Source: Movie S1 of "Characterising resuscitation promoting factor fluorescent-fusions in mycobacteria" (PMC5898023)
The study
Resuscitation promoting factors (Rpfs) are peptidoglycan glycosidases that can reactivate dormant mycobacteria. The authors fuse each of the five Mycobacterium tuberculosis Rpfs to a fluorescent protein, EGFP or mCherry, produce them in the fast-growing relative M. smegmatis, and test the fusions' localisation and function.

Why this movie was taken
It is the time-lapse example for the EGFP set. M. smegmatis mc2 155 cells carry a replicative plasmid in which a tetracycline-inducible promoter drives RpfE with EGFP at its C-terminus. Green is RpfE-EGFP. Cells were induced before loading, then grown at 37 °C in a microfluidic chamber under continuous flow of medium with inducer. Single fluorescence panel, widefield microscope, 63x objective; the methods give one capture every 15 min, with z-stacks at 1 µm steps. There is no printed clock; 23 frames. The white scale bar's length is not stated for the movie (5 µm in the paper's still images).

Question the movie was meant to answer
Where in the cell is the RpfE-EGFP signal, and does its distribution change over time?

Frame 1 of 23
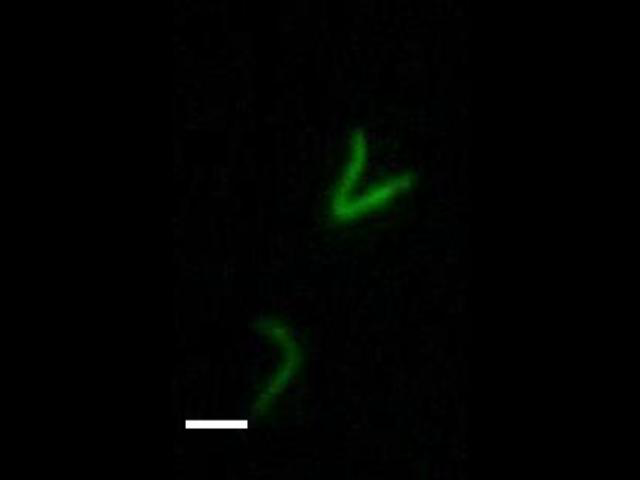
These M. smegmatis rods are already making RpfE-EGFP, since inducer was added before loading and lifts Tet repression of the plasmid promoter. Mycobacteria insert new wall mainly near their poles, then build a septum, and daughters often snap into a V while still joined at one end. RpfE is a peptidoglycan glycosidase that normally carries an export signal, so its expected workplace is the envelope, where septal or polar enrichment would hint at a role in growth or separation. The movie asks whether the fusion gathers at such sites and moves over the cell cycle.

For now the fusion fills the cells along most of their length, without a discrete polar focus or septal band. The two brighter arms meeting at an angle are probably sisters after V-snapping, although one sharply bent cell can't be excluded. Signal is somewhat stronger at their junction and partway along one arm, which could be local enrichment or simply overlapping, better-focused cell bodies. The separate curved cell is dimmer, perhaps from lower plasmid copy number or weaker induction, or because it lies out of focus. Widefield blur can't separate cytoplasm from envelope in such thin rods; in other bacteria, EGFP exported unfolded through Sec usually stays dark, so a cytoplasmic pool may contribute substantially.

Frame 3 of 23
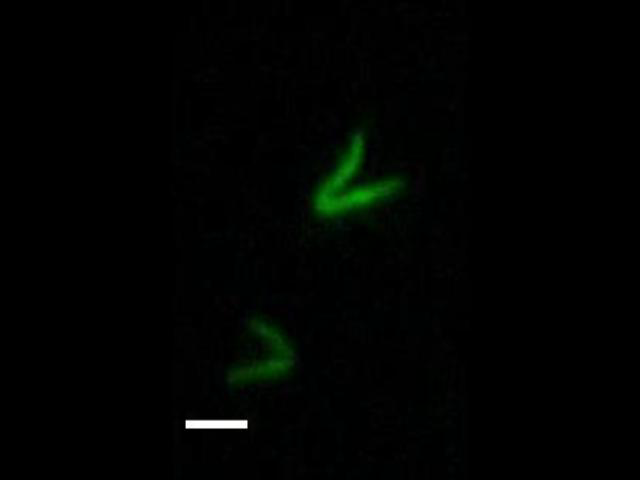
The dimmer curved "cell" was probably two sisters already divided by a septum: by the next capture, about 15 min later, its smooth arc has become a sharp-cornered V. The arms close only from about 95° to 75-80°, so the main change is that a bend once spread along the rod is now concentrated at one point between two straight arms. This fits V-snapping. In work on M. smegmatis and related actinobacteria, the outer wall bridging the septum breaks on one side under tension within about 10 ms, far below this sampling, and the sisters hinge on what remains [PMC4999543]. Because the chain was already bowed almost to a right angle, an earlier snap first seen tilted or out of focus, or flow pressing on a weak septum, stays possible.

No RpfE-EGFP band stands out at this hinge before or after the change. RpfE is known to bind the septal hydrolase RipA [PMC2262848], but these frames neither show nor exclude a small septal pool.

In the brighter pair, the angle also narrows modestly. The stronger patch midway along one arm persists in every capture, away from the other arm, so overlap explains it poorly. It may be local enrichment, perhaps at a future division site, though cell thickness or focus could contribute.

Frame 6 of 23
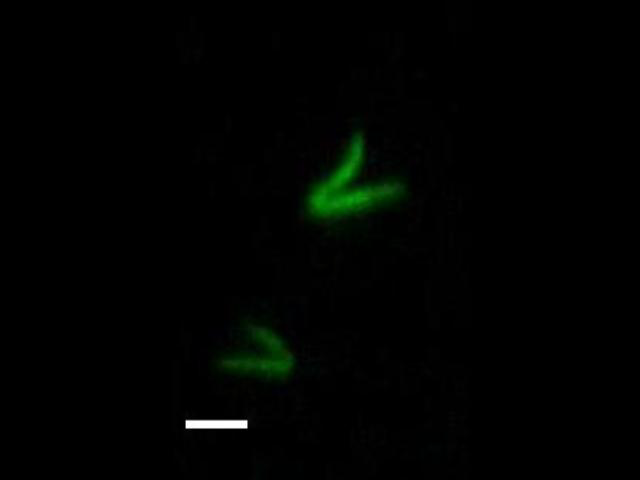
The brighter sisters are growing while still attached: their two arms together lengthen by about 7% over these 45 min, and the junction shifts outward while the outer tips stay nearly in place. Known growth is polar and usually faster at the old pole, but the shift alone cannot show which pole grew.

In the dimmer pair, one sister swings toward the other, closing the V from about 75° to 52°. This slow closing follows the abrupt sharpening of the bend, yet the sisters show no clear lengthening, so it looks like rotation about a flexible hinge more than closing driven by growth. Relaxing wall at the hinge, flow or contact with the chamber could supply the force. One sister's inner end now projects slightly past the other, as expected if the new poles are rounding up as separate ends.

RpfE-EGFP still fills the rods. The mid-arm patch softens rather than sharpening into a band, which weakens my division-site suggestion. A similar stretch is now evident along the other brighter sister, also near mid-length, so the uneven signal may reflect something both sisters share, such as a thicker or better-focused middle. The stronger junction signal may simply be two crowded cell ends.

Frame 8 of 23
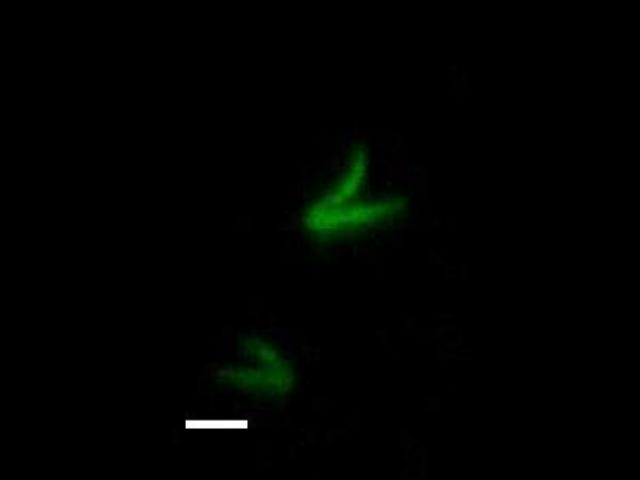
The brighter sisters probably keep elongating slowly, by about 4% in these 30 min, while drawing closer side by side. The cleft between their inner halves narrows at the sharper intermediate capture and then fills in abruptly now, so part of the filling is softer focus rather than cells touching. The outer half of one sister still angles off. That bend suggests the rod is curved by hinge or surface contact rather than pivoting as a stiff arm, though projection could exaggerate it. M. smegmatis typically doubles in about three hours, so only slight lengthening is expected in 30 min.

The dimmer pair closes by only a few more degrees and shows no measurable lengthening, so its rotation about the hinge seems to be running out. Both pairs shift together, which is stage or chamber drift, not cell movement.

RpfE-EGFP still fills the rods without a clear polar focus or septal band. The mid-arm patch sharpens at the intermediate capture and softens again as focus worsens, so its earlier softening was weak evidence against local enrichment. The peaks dim now, but the total signal of each group does not fall, as expected when light is spread by blur rather than when protein is lost.

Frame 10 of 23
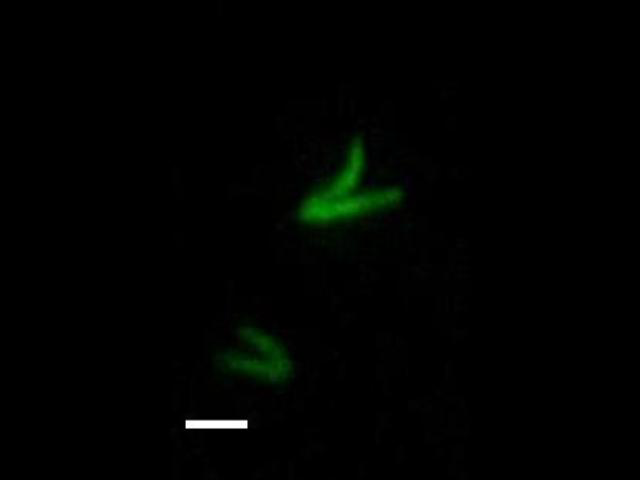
The brighter sisters continue their slow wall growth: their arms lengthen by about another 6% over these roughly 30 min, in line with the pace since the previous hour. This is steady elongation, slower than a three-hour doubling would give. Neither pair takes an abrupt new step, and both stay hinged.

The cleft between the brighter sisters reaches back toward the hinge when focus sharpens at the intermediate capture, but less deeply than in the last equally sharp capture, and then fills again. Blur therefore exaggerates the closing but does not explain it all: the inner halves are gradually drawing together. One sister's outer half stays bent throughout, which supports lasting curvature.

The dimmer pair holds its V at roughly 45° and its length does not change measurably, so growth there is slower or hidden by tilt and focus.

RpfE-EGFP still spans the rods with no distinct polar cap or septal band. The mid-arm patch is again strongest when sharp and remains visible now, so uneven signal there seems real, though a thicker or better-focused stretch of cell could still produce it. It has not narrowed into a septum-like band.

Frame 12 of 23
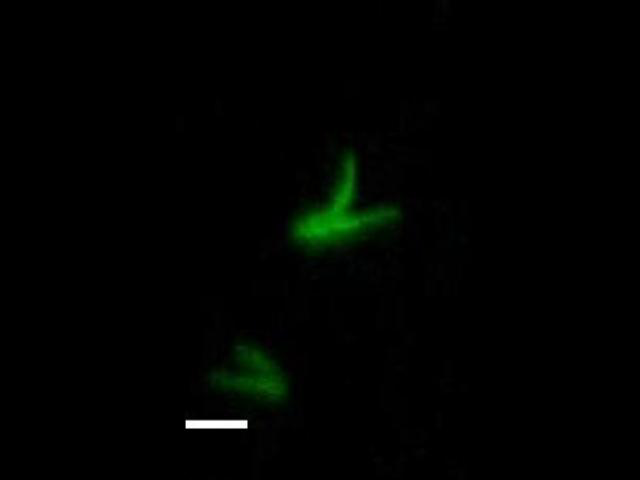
The brighter sisters are still joined and their inner halves have now closed against each other: no cleft remains even at the sharp intermediate capture. One sister's outer half rises from the pair at a sharper angle, where two captures ago it curved away more smoothly. Its partner's outer half contrasts more with the inner half, with a step near the old mid-arm patch, but the outer half keeps about the same signal; the inner stretch has become brighter, as expected where two cells now lie together. Both sisters could be nearing division at mid-length, since a septum would separate compartments and allow a later snap. But no dark gap or RpfE-EGFP band marks a septum, and the hinge end blurs while the rising arm stays fairly sharp, so tilt and overlapping haze could produce the same picture. The mid-arm patch now reads more as the edge of a brighter region than as a discrete site.

The brighter arms lengthen by another 6% or so, continuing the slow, steady growth of the last hour or two. The dimmer pair keeps its V; its cleft fills mainly as focus softens. RpfE-EGFP still extends through all the rods, with no resolved polar focus.

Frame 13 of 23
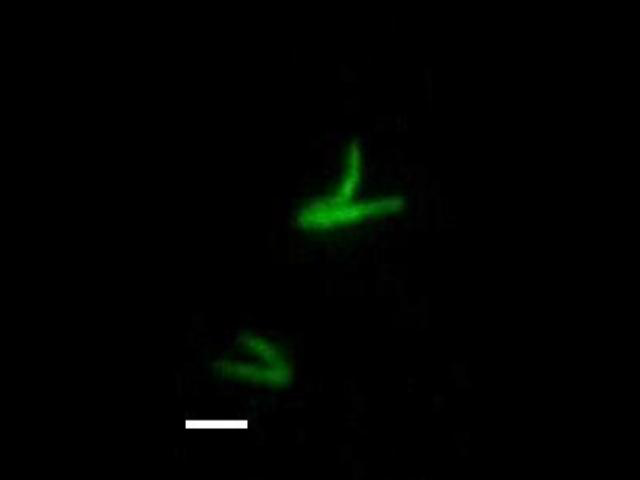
The sisters keep their arrangement over this roughly 15-min interval. Both pairs shift together, with no elongation beyond blur, as expected from one short slice of a cell cycle lasting hours.

The useful evidence comes from better focus. In the brighter pair, one sister's outer half still rises steeply from the pair, so the bend isn't just haze. A septum that has already snapped at mid-length could explain it, but so could a curved, still undivided rod, since the crowded inner halves hide the bend itself. The partner's outer half now runs smoothly into the inner half, and its former step has become a gradual fall in signal. That weakens my suggestion that this partner was nearing division; the brighter inner stretch probably includes light from the adjacent sister.

The dimmer pair's cleft is clear again, confirming that it had filled through blur. RpfE-EGFP remains spread along the rods, uneven but without a resolved septal band or polar focus.

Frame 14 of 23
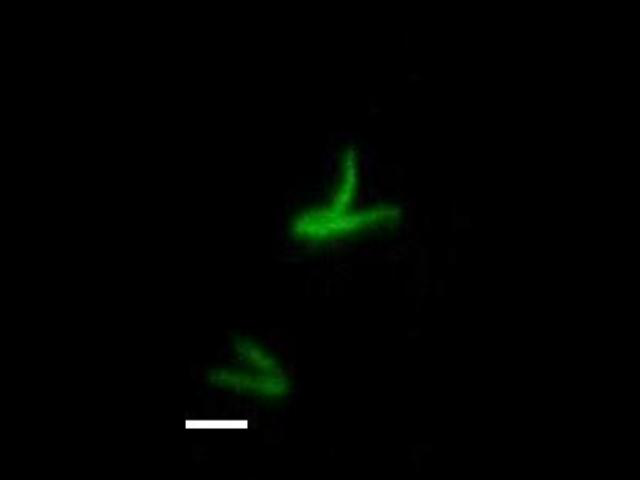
The sisters probably continue slow wall growth, but this single interval of about 15 min shows no clear division or separation. Both pairs mostly drift together, and the slight apparent lengthening of their rods is no larger than the change in focus at their tips.

In the brighter pair, the rising outer half now runs into the crowded inner half as a smoother curve, with no dark gap at its base. That slightly favours a curved, undivided rod over a completed mid-length snap, although overlapping light still hides the critical stretch.

In the dimmer pair, one sister's signal fades just before the hinge. The same dip of roughly a quarter was already present about two hours ago and has come and gone since, so it is a standing feature of that inner end, probably a thinner or tilted new pole, and not evidence that the sisters are detaching. RpfE-EGFP still extends along the rods without a resolved polar cap or septal band, so no redistribution is evident.

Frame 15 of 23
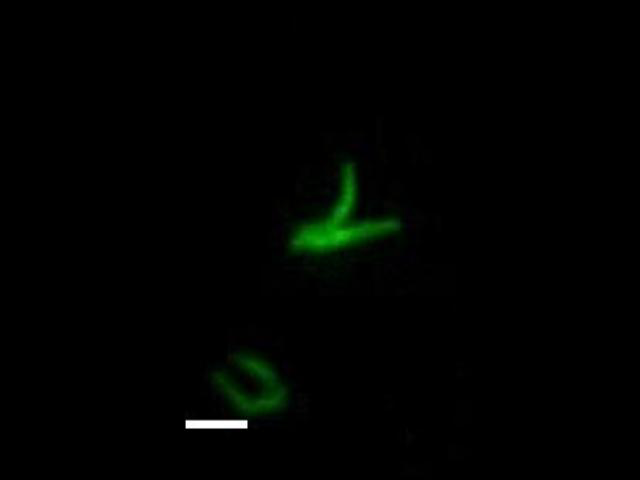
One sister in the dimmer pair has probably completed its own division and V-snapped. Its rod was straight about 15 min ago and now bends by some 65-85° near mid-length. Both of its halves move: the outer half swings in toward the other sister while the inner half swings away, reopening the original hinge from about 45° to 75° and turning the V into a U. Flow or contact could have bent an undivided rod, but the suddenness resembles the first change of shape, roughly three hours earlier, about one M. smegmatis generation. The corner is still somewhat rounded at this focus. If this is a snap, a septum had already split the rod, and its outer wall probably tore on the convex side.

The original hinge still carries continuous signal, though the dip at the other sister's inner end is deeper now that the cells there are spread apart. The sisters remain attached.

RpfE-EGFP runs around the new bend without a bright band or dark gap, so even a probable division site shows no resolved enrichment. The brighter cells keep their arrangement. The rising half's similar bend makes an earlier mid-length snap somewhat more plausible there, though its curve remains smooth.

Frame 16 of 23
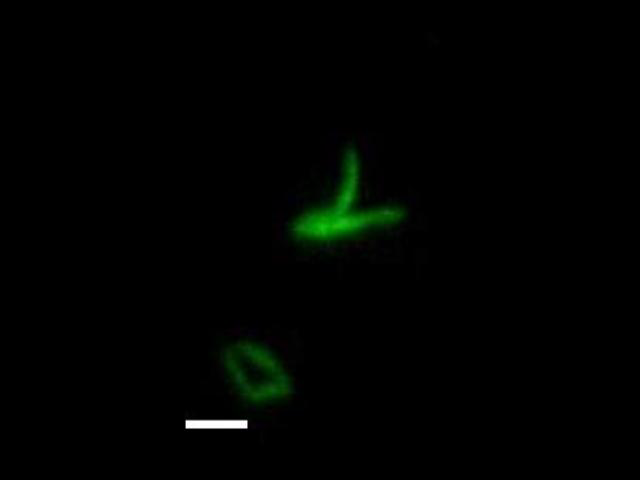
The probable new daughters of the dimmer pair keep folding after their snap: over about 15 min the outer one swings further inward until its tip meets the far sister's tip, turning the U into a closed ring. The swing is modest, and its arm also looks slightly longer, so a little polar growth may have helped, though tip blur could account for that. The kink keeps its place and stays sharp, which supports a hinge left by division over a rod bent briefly by flow. This resembles the slow closing after the first snap, when growth around a hinge was my favoured cause, with flow as an alternative. The ring means only that the tips touch or overlap in projection, since these poles are not expected to fuse.

RpfE-EGFP runs all round the ring, without a resolved band at either corner or a focus where the tips meet. The brighter cells mostly drift together, and the rising half's bend still looks smooth, adding nothing decisive about division there.

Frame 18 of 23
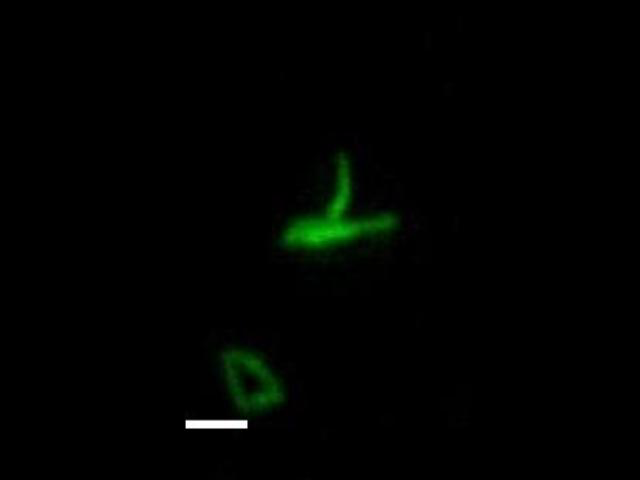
The dimmer cells' ring is probably settling into stiff compartments joined at flexible corners. Over about 30 min, once shared drift is discounted, the formerly bowed side straightens and swings more upright, and the closed loop becomes a wedge with clearer corners. The change was under way at the blurrier intermediate capture, so focus isn't the whole explanation. Straight sides between persistent bends favour division hinges over flow bending, with growth or contact between the touching cells probably supplying the force.

In the brighter group, the rising half now meets the crowded inner half abruptly, with a blunt base, and the crowded part has a flatter edge beneath it. This nudges me back toward a completed mid-length division, against the smooth, undivided rod I favoured earlier, although no gap separates them and sharper focus contributes.

RpfE-EGFP still extends through the rods, without a resolved band at the corners or rising cell's base. The brighter inner stretch remains where cells overlap.

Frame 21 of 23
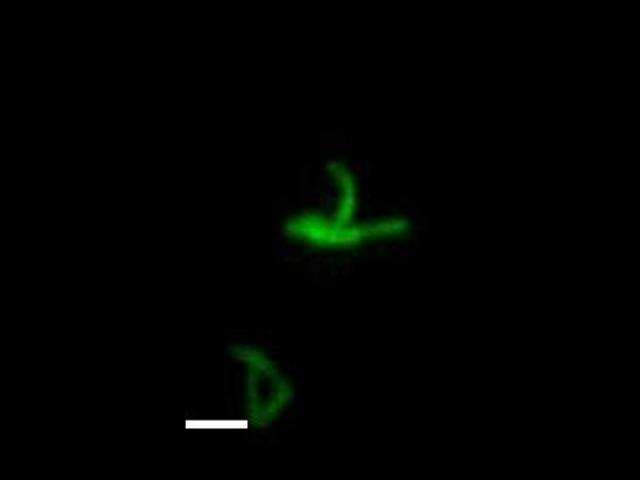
The brighter group's lower sister has probably divided and snapped. Its inner stretch and outer arm had stayed within about 10° of a straight line for an hour, then within a single 15-min capture they bend by some 45° near the old mid-arm step, both halves tilting up around it. That speed and place match a V-snap better than gradual bending by growth. Still, the crowded stretch also holds the other sister's inner half, no septum is visible, and flow could have bent the rod; the bend has since partly reopened. One capture later the rising cell's free end swings over the crowded cells by 20-25°, first as a mid-length kink, then as a smooth arch. A second snap is possible there, but the arch equally suits contact or flow.

The dimmer daughters rotate about their division hinges. The newer joint closes from about 85° to 55° while the original hinge opens from about 70° to 90°, so one tip slips down onto its neighbour's flank and leaves the neighbour's pole overhanging. The sides barely lengthen, and the touching poles have not fused.

RpfE-EGFP remains along all the rods. The stronger patch where the crowded cells angle coincides with likely overlap, so it does not establish septal recruitment, and no band marks the new bend.

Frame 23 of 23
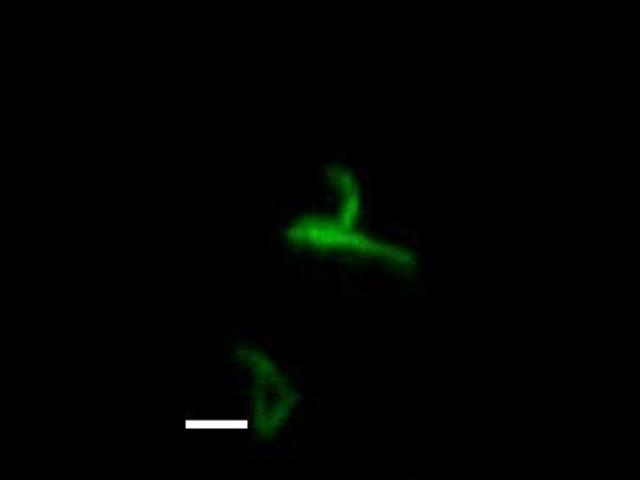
The brighter group's outer arm keeps pivoting as a probable separate compartment about the joint that bent suddenly over an hour ago. Over about 30 min it swings by nearly 30°, past level to the opposite side of the crowded cells' axis, so the joint straightens and then bends slightly the other way. A hinge that flexes both ways near mid-arm supports a division joint there, although flow bending an undivided rod remains possible. The swing is spread over both intervals, so it looks like slow rearrangement by growth and contact, not a fresh snap. The rising cell's free half stays curled over at much the same angle, perhaps more hooked at its blurred tip, which leaves division there unproven.

The dimmer ring keeps its overhanging pole and lengthens slightly, which fits slow growth at the limit of blur.

RpfE-EGFP passes through the pivot without a lasting band, and a speck in the rising cell lasts one capture. Across about 5.5 h, these frames show broad, uneven signal but no sustained move to septa or poles. Small envelope pools could be hidden, and brightness changes cannot be separated from focus and overlap.

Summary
*M. smegmatis* grows mainly at its poles, builds a septum, then often breaks the outer wall on one side, so joined daughters snap into a V. Both induced groups carry RpfE-EGFP throughout. Times assume 15-min captures.

In the dimmer group, an arc already bowed nearly to a right angle sharpened into a V within the first 15 min, probably V-snapping. The sisters then closed to about 45° over 1.5-2 h with little measurable lengthening, and grew mainly later. At about 3.5 h one of them bent abruptly near mid-length, probably its own division, as the first hinge reopened. By 3.75 h the chain formed a ring; by 5 h one pole had slipped along its neighbour.

The brighter pair, already V-shaped, lengthened steadily while its inner halves closed together. From about 2.75 h one outer half rose steeply. At about 4.5 h the other sister bent by some 45° within one capture, probably another division snap, and its outer arm later swung across the axis. The rising cell arched over at 4.75-5 h. Some of these bends may be division joints, but contact or flow could also produce them. No group visibly separated.

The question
The movie answers partly. At this resolution, RpfE-EGFP extends along the rods, unevenly, with no resolved, sustained polar focus or septal band (frames 1, 8, 13, 16, 23). It runs round the probable new division bends at frames 15-16 and 19-21 without a band. The persistently bright inner stretch of the upper group (frames 13-23) coincides with crowded cells, so overlap may explain it. Early patches near mid-length, in both brighter sisters by frames 6-7, are less easily explained by overlap. One lay close to the later bend, but neither narrowed into a septum-like band. In the paper's RpfB-EGFP movie, putative inclusion bodies stand out as foci about twice the typical signal along the cell, so lasting foci of that strength should have been visible here. I see shape changes without convincing redistribution. Cytoplasm and envelope cannot be separated, no membrane or septum marker is present, and brief or small pools could be missed.

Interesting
First, growth looks slow. Traced roughly, both groups lengthened 1.5-fold or slightly more in 22 intervals (5.5 h), whereas healthy *M. smegmatis* typically doubles in about three hours [PMC8433163]. In the paper's RpfE-mCherry movie, three well-isolated cells doubled in length in about 12-21 intervals; if those were also 15 min, carrying an RpfE fusion does not by itself explain the slower growth. Illumination, EGFP export burden or chamber conditions could. Confidence is moderate to low because tilt and overlap hide length. Comparing uninduced, EGFP-only and catalytically inactive RpfE cells, with and without illumination, would test this.

Second, the sisters in the dimmer group seem out of step: one kinked at 3.5 h and lengthened roughly 1.7-fold overall, while the other lengthened about 1.4-fold without a comparable kink. Unequal growth from the two poles, known in *M. smegmatis* [PMC3438161], could explain it. I'm moderately sure of the kink, less of the cause. A septal marker and pulse-labelled wall, followed in many lineages, would test it.

Third, daughters stay joined through folding into a ring. Incomplete wall cleavage might leave lasting hinges, or they may simply stick together. RipA-depleted *M. smegmatis* grows in chains [PMC2262848], so limited hydrolase activity is one candidate. Confidence is low. Membrane staining, altered flow and RipA depletion would help distinguish these.

